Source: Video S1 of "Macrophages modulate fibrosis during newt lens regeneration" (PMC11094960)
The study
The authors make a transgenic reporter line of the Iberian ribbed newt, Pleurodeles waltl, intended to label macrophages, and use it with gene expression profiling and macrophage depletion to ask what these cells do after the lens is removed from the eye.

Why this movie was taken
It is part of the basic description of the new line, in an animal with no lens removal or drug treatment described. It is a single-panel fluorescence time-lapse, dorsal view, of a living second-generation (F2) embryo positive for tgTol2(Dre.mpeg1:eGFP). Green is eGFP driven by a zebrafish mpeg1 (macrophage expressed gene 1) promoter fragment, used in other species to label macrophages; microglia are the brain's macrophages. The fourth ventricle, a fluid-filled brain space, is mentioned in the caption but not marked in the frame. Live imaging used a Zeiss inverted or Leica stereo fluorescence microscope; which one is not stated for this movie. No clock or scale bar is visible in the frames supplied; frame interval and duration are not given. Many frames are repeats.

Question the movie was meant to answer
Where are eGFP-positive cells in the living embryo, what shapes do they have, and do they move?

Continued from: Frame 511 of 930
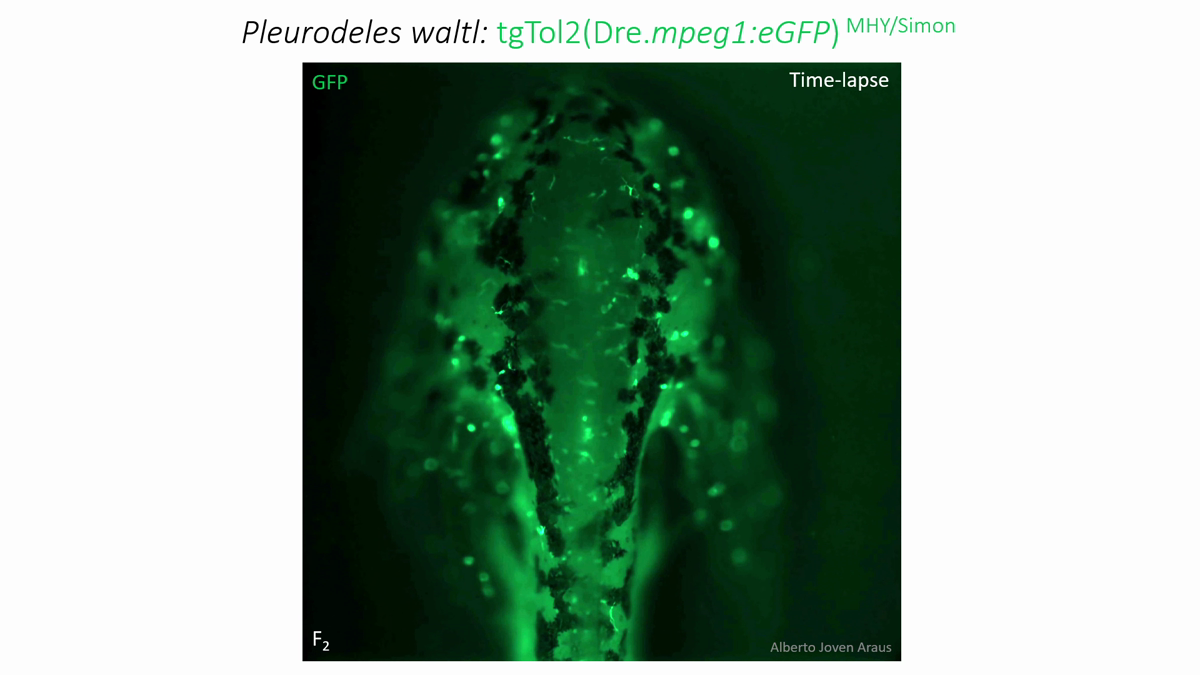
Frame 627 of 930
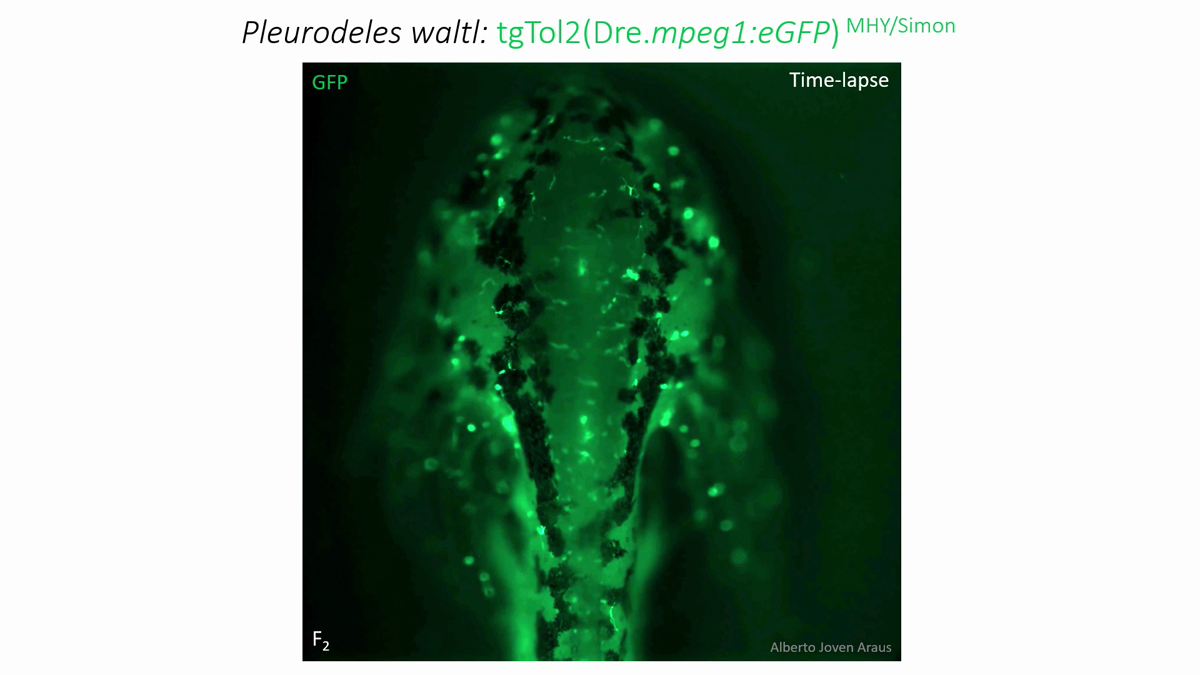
The mpeg1:eGFP cell that had come to rest in the hindbrain cluster turns round and starts back towards the head. After staying almost still at first, it swings to the other side of the midline group and moves about two body lengths, gathering pace. By the end it overlaps the front, round cell, which looks larger and brighter because two signals add together there. It came down one side of that cell and is going up the other.

A gradual reversal is well known in macrophages that wander without a fixed gradient. A slow eddy in fourth-ventricle fluid would also carry a cell round in such a curve, so the turn alone does not separate crawling from drift. It does rule out steady one-way flow. The resident cells of the cluster keep their places.

Further headward, the lobed cell at the pigment band continues to slim on its headward side without shifting its site. The gill-region cells, including a closely paired set in one gill, and the thin crosswise cells remain in place.

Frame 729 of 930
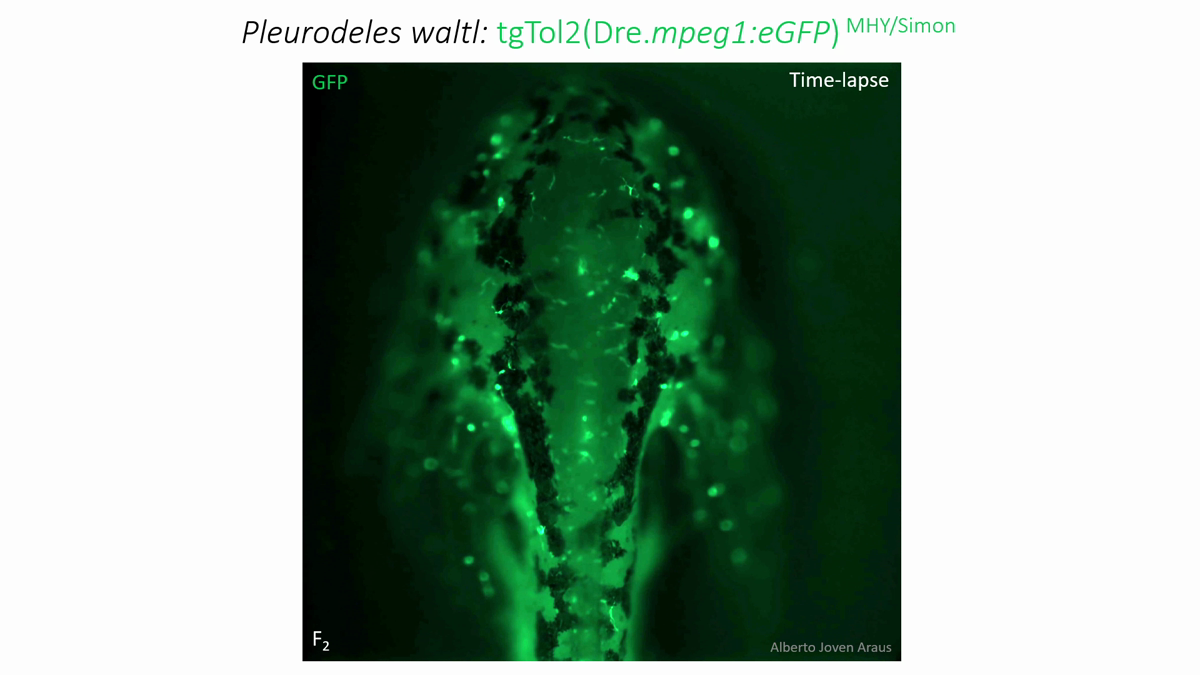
The compact mpeg1:eGFP cell leaves the hindbrain cluster and runs headward, covering about twenty body lengths. It can be followed without a break from the cell that travelled down earlier, so one cell has gone out and come back. It accelerates away from the round cell and moves, at its fastest, about five times quicker than on the tailward journey. It crosses both midline residents again, enters the zone of thin crosswise cells, veers slightly to one side, then passes beyond the place where it first set out.

The residents it crosses do not shift, and the runner does not hesitate at them. Its quickest pace is close to that of particles drifting in the water outside the embryo, which raises the case for fluid carriage. In frog tadpoles, fluid in the fourth ventricle moves at roughly 10-30 µm/s and circulates in loops (PMC7731788, PMC3350447). Macrophages crawling in zebrafish manage about 2 µm/min (PMC8115330). A time base would decide between these; without one, crawling and drift both stay open.

The cluster, pigment bands and gill cells hold position.

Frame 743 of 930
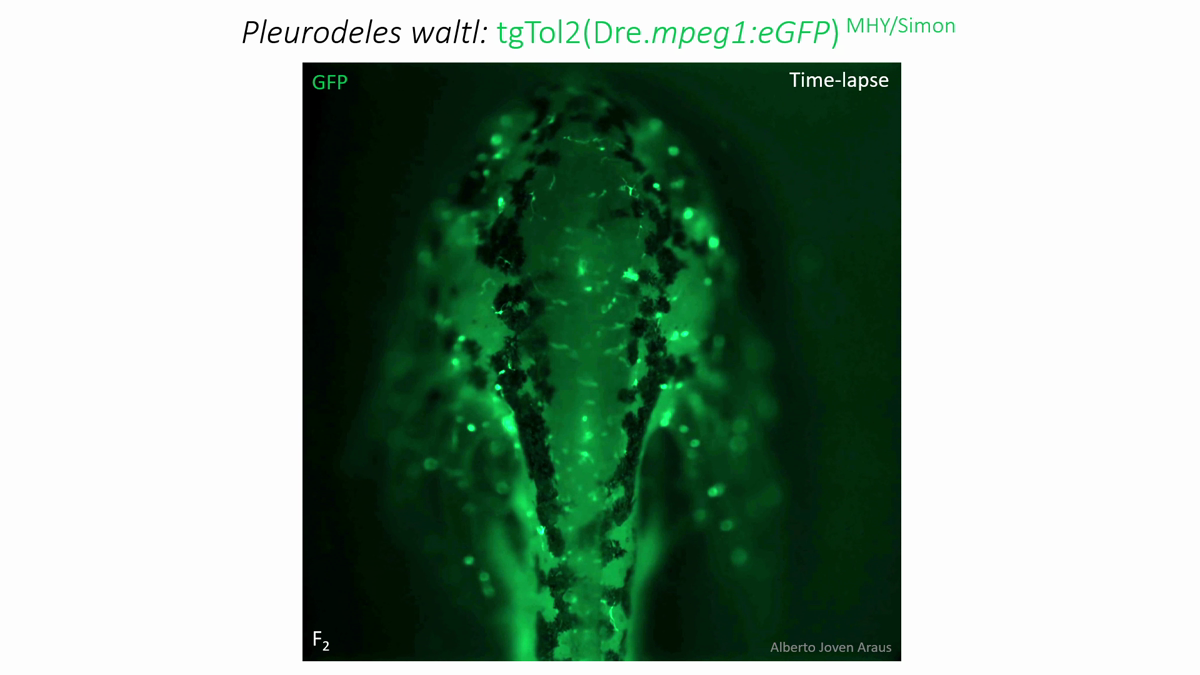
The headward-running mpeg1:eGFP cell slows sharply among the foremost thin cells. It advances only about one more body length and curves to one side as it does so. It remains a bright, compact spot, distinct from the thin profiles around it, so it has neither settled into a crosswise shape nor sunk out of focus.

Losing speed so soon after a fast run would suit a crawling macrophage about to reorient, and equally a drifting cell reaching the edge of a current. The curve is smooth and shows no halt or new leading process, which gives no extra weight to crawling.

The cells left in the hindbrain cluster keep their order and none follows, so there is no sign of a shared cue moving the group. The crosswise cells keep their bends, and the rounded gill-region cells stay lodged in place, consistent with a largely resident population at baseline.

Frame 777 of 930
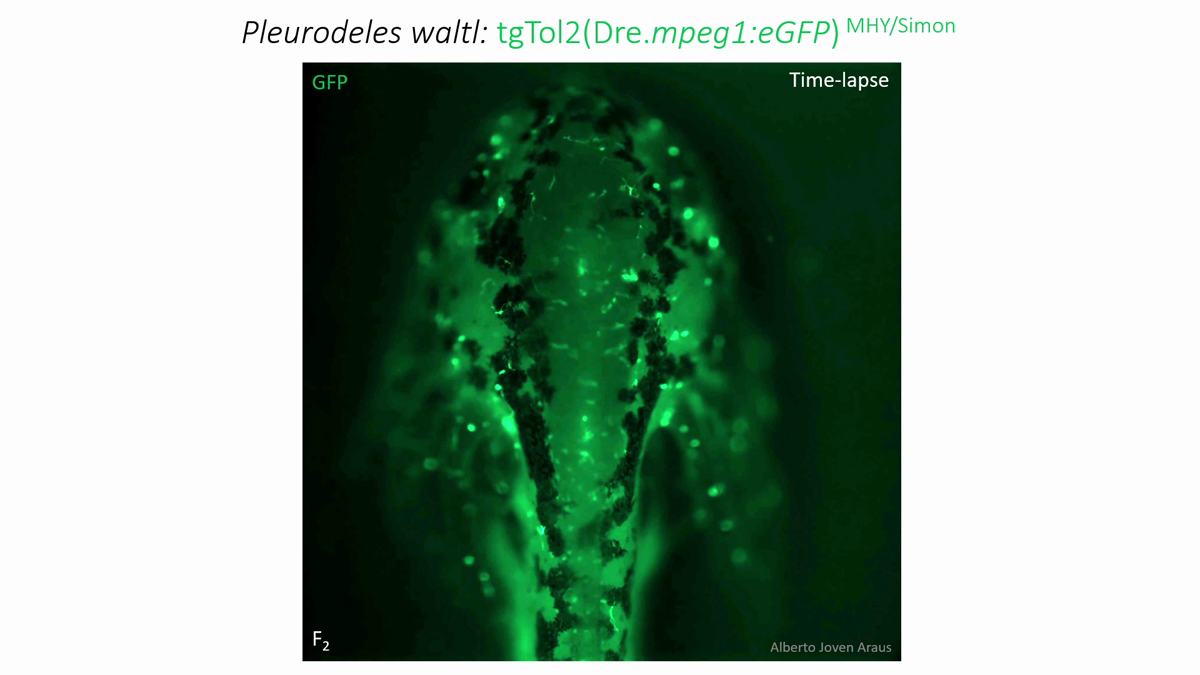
The travelling mpeg1:eGFP cell makes a second turn, this time from headward to tailward. It reaches its furthest headward point early in this stretch, curves round to one side in a tight arc of little more than one body length, and starts back. It stays compact throughout, briefly dimmer as it comes out of the turn.

At the same time a resident cell changes shape. The bright, lobed cell at the edge of the pigment band loses its compact, triangular outline and opens into two arms with a gap between them, one reaching headward and one towards the midline. Its centre moves very little and its neighbours do not change, so this is probably real extension and retraction rather than a shift in focus, though the brain signal brightens slightly overall. Process remodelling without travel is what resident macrophages do when they sample their surroundings in other vertebrates.

The hindbrain cluster keeps its order, and the crosswise and gill-region cells hold station.

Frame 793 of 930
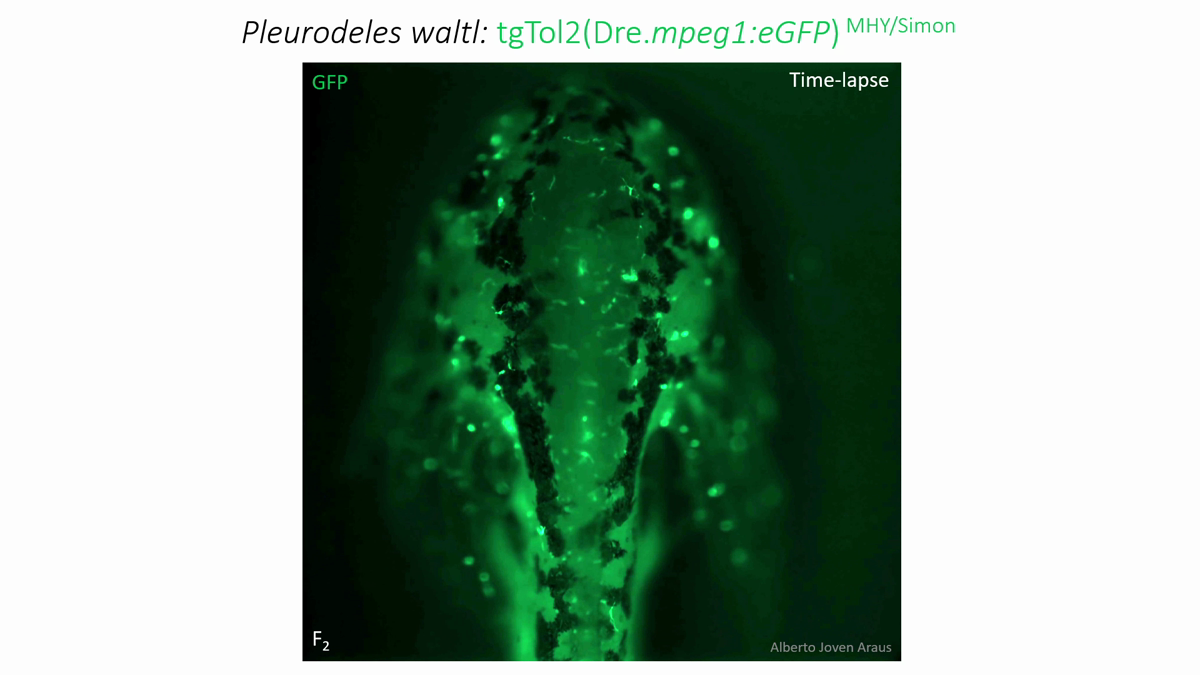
The travelling mpeg1:eGFP cell is now heading tailward again, picking up speed. It moves about one and a half body lengths among the thin crosswise cells near the midline, as a small, bright, slightly drawn-out spot. It runs on continuously from the turn just made, so it is the same cell that ran headward out of the hindbrain cluster.

Two reversals, each through a smooth arc, mean the cell is patrolling back and forth or being carried round a loop. Neither a fixed source of attractant nor a steady one-way flow would easily explain this path.

The resident lobed cell at the pigment band keeps its new two-armed form, so its change of shape was more than a flicker. The hindbrain cluster, the crosswise cells and the rounded gill-region cells remain at their sites.

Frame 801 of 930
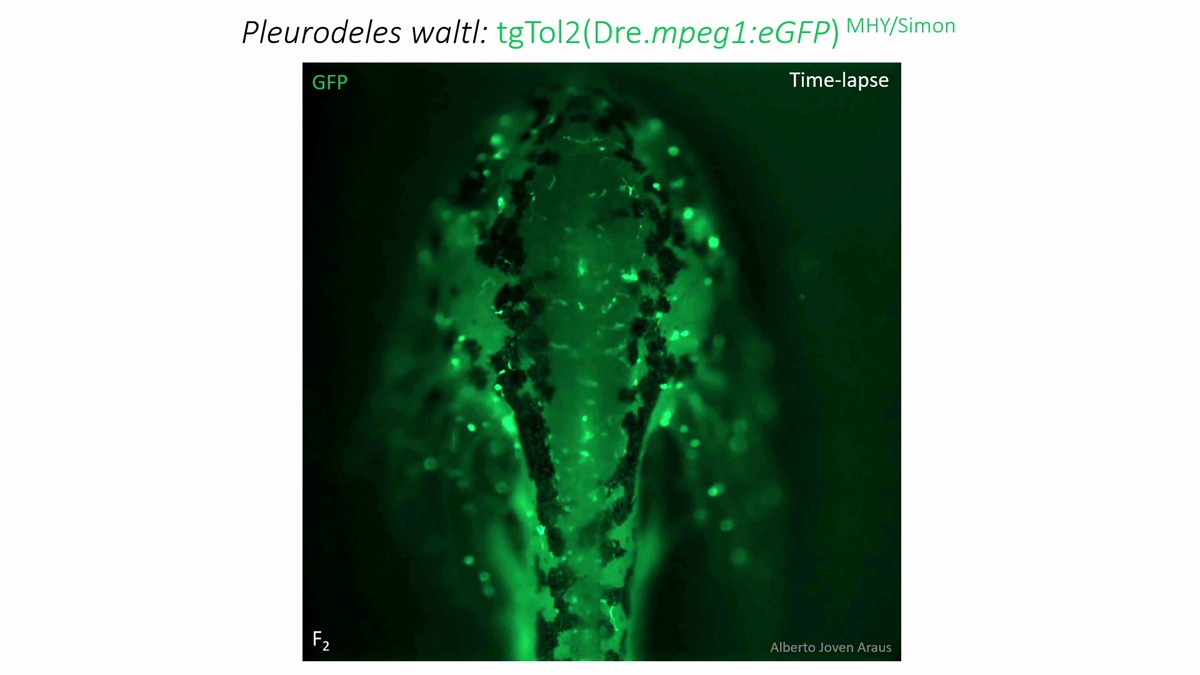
The travelling mpeg1:eGFP cell carries on tailward over the brain, moving nearly one body length even in this short stretch. It is still accelerating gently, and its outline is drawn out roughly along its path, with a narrow trailing part. A polarised, crawling macrophage would elongate in this way, but blur or two overlapping depths cannot be ruled out in so small a profile.

The thin crosswise cells beside its path keep their bends and do not respond. The hindbrain cluster keeps its order and spacing, and the gill-region cells hold station, consistent with tissue residence. The contrast between one moving cell and many still ones within the same few frames shows that time is passing and the residents are holding their places.

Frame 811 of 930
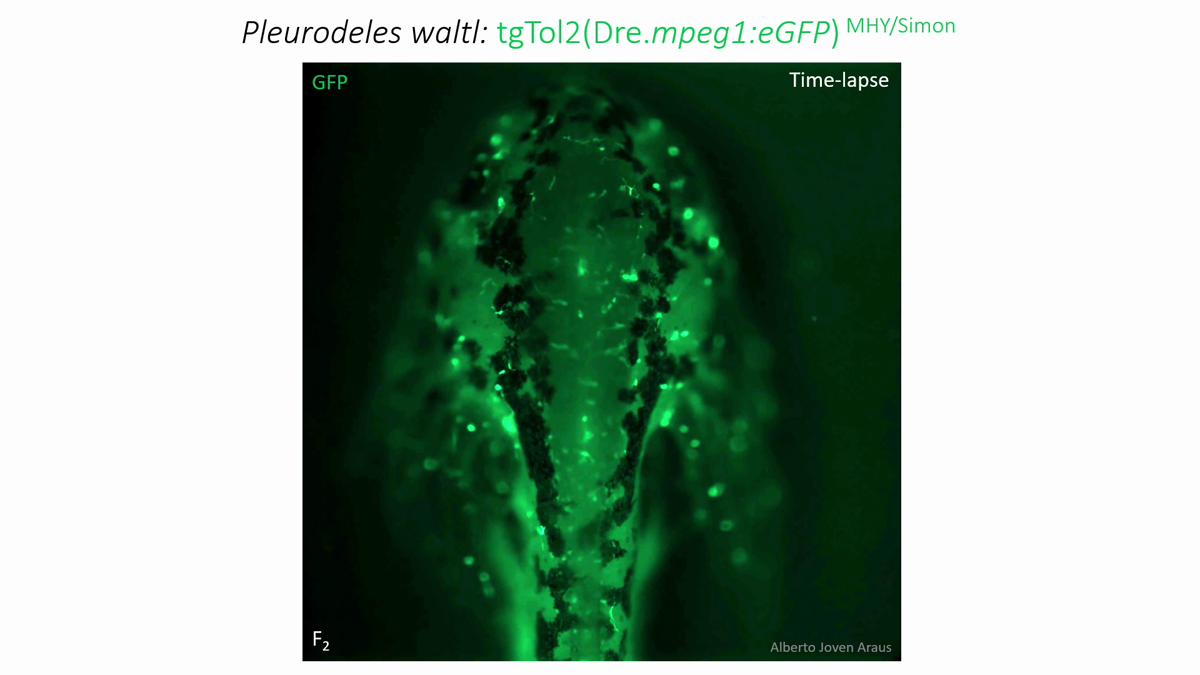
The travelling mpeg1:eGFP cell keeps going tailward, covering a little over one body length along a nearly straight line. Its path runs beside, not along, the one it took on its headward run, so it is not simply retracing a narrow track. A cell free to wander over a broad surface, or within a fluid space, would fit that better than one confined to a single vessel or fibre tract.

The pace is now about twice that of its first tailward journey but well short of the fast run headward. Its outline remains compact and slightly elongated in the direction of travel.

In the hindbrain cluster the resident cells keep their order and outlines, and none leaves or joins. The rounded and ring-like gill-region cells also stay put, again fitting lodging in tissue rather than circulation.

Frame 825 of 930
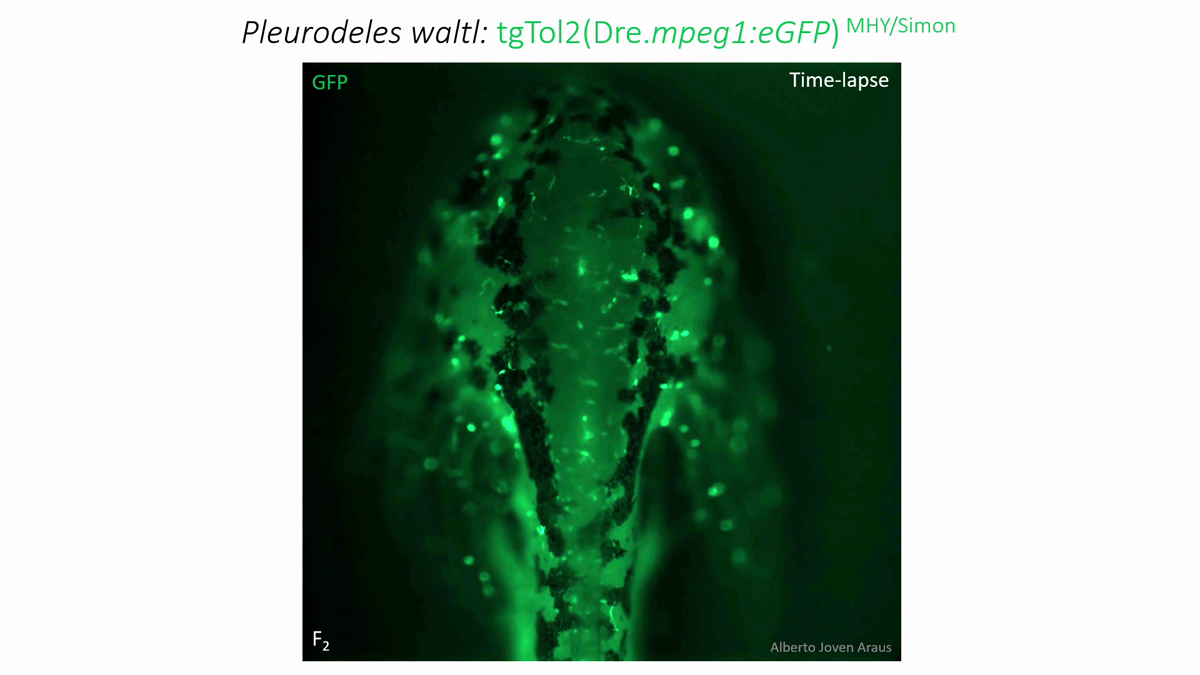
The travelling mpeg1:eGFP cell continues tailward, moving nearly two body lengths while its crosswise neighbours and the pigment bands keep their places. It has now returned to the level of the crosswise row from which it first set out, to one side of its original starting place. Its identity is secure, because it has been visible as a separate bright spot since its last turn.

The pace is even and the outline stays elongated along the path. A wandering macrophage often revisits the same territory in other tissues, and a looping current would bring a drifting cell back as well, so the return does not decide between them.

The hindbrain cluster keeps its order and the gill-region cells stay at their sites. Travel at baseline is therefore confined to one compact cell within a mostly resident population, although some residents change shape.

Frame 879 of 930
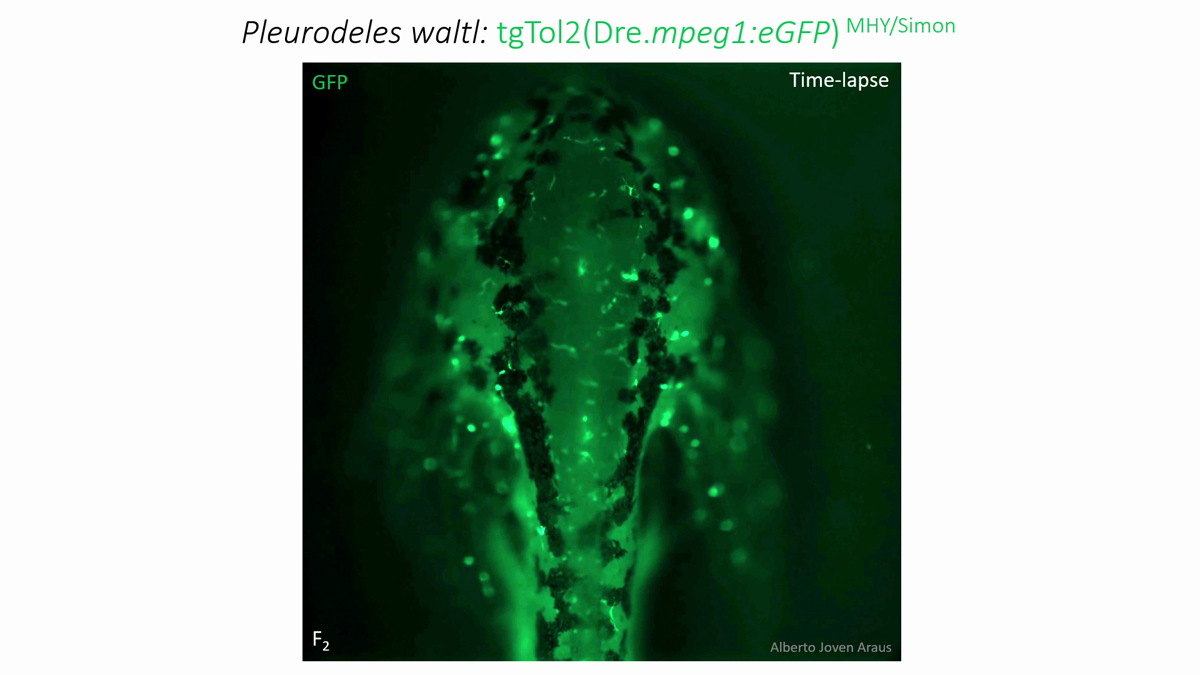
The travelling mpeg1:eGFP cell comes down to the midline end of a thin crosswise cell, slows and turns there. It moves about four more body lengths tailward, losing speed over the last part, until its bright spot lies just beyond the tip of the crosswise cell. It then edges sideways along that tip, and by the end the two signals merge and the crosswise cell seems to have a thickened, bright end.

This is its third reversal, and here it happens beside a resident cell rather than in open tissue. A macrophage slowing and sidestepping at a neighbour suggests contact, perhaps with brief probing. Overlap at different depths would look the same, and the view cannot show whether the membranes touch. The crosswise cell itself keeps its position and bend, so the bright end is better explained by the visitor than by swelling.

In the hindbrain cluster the compact cells keep their order and spacing. The rounded and ring-like gill-region cells remain at their sites, as expected of tissue-lodged cells.

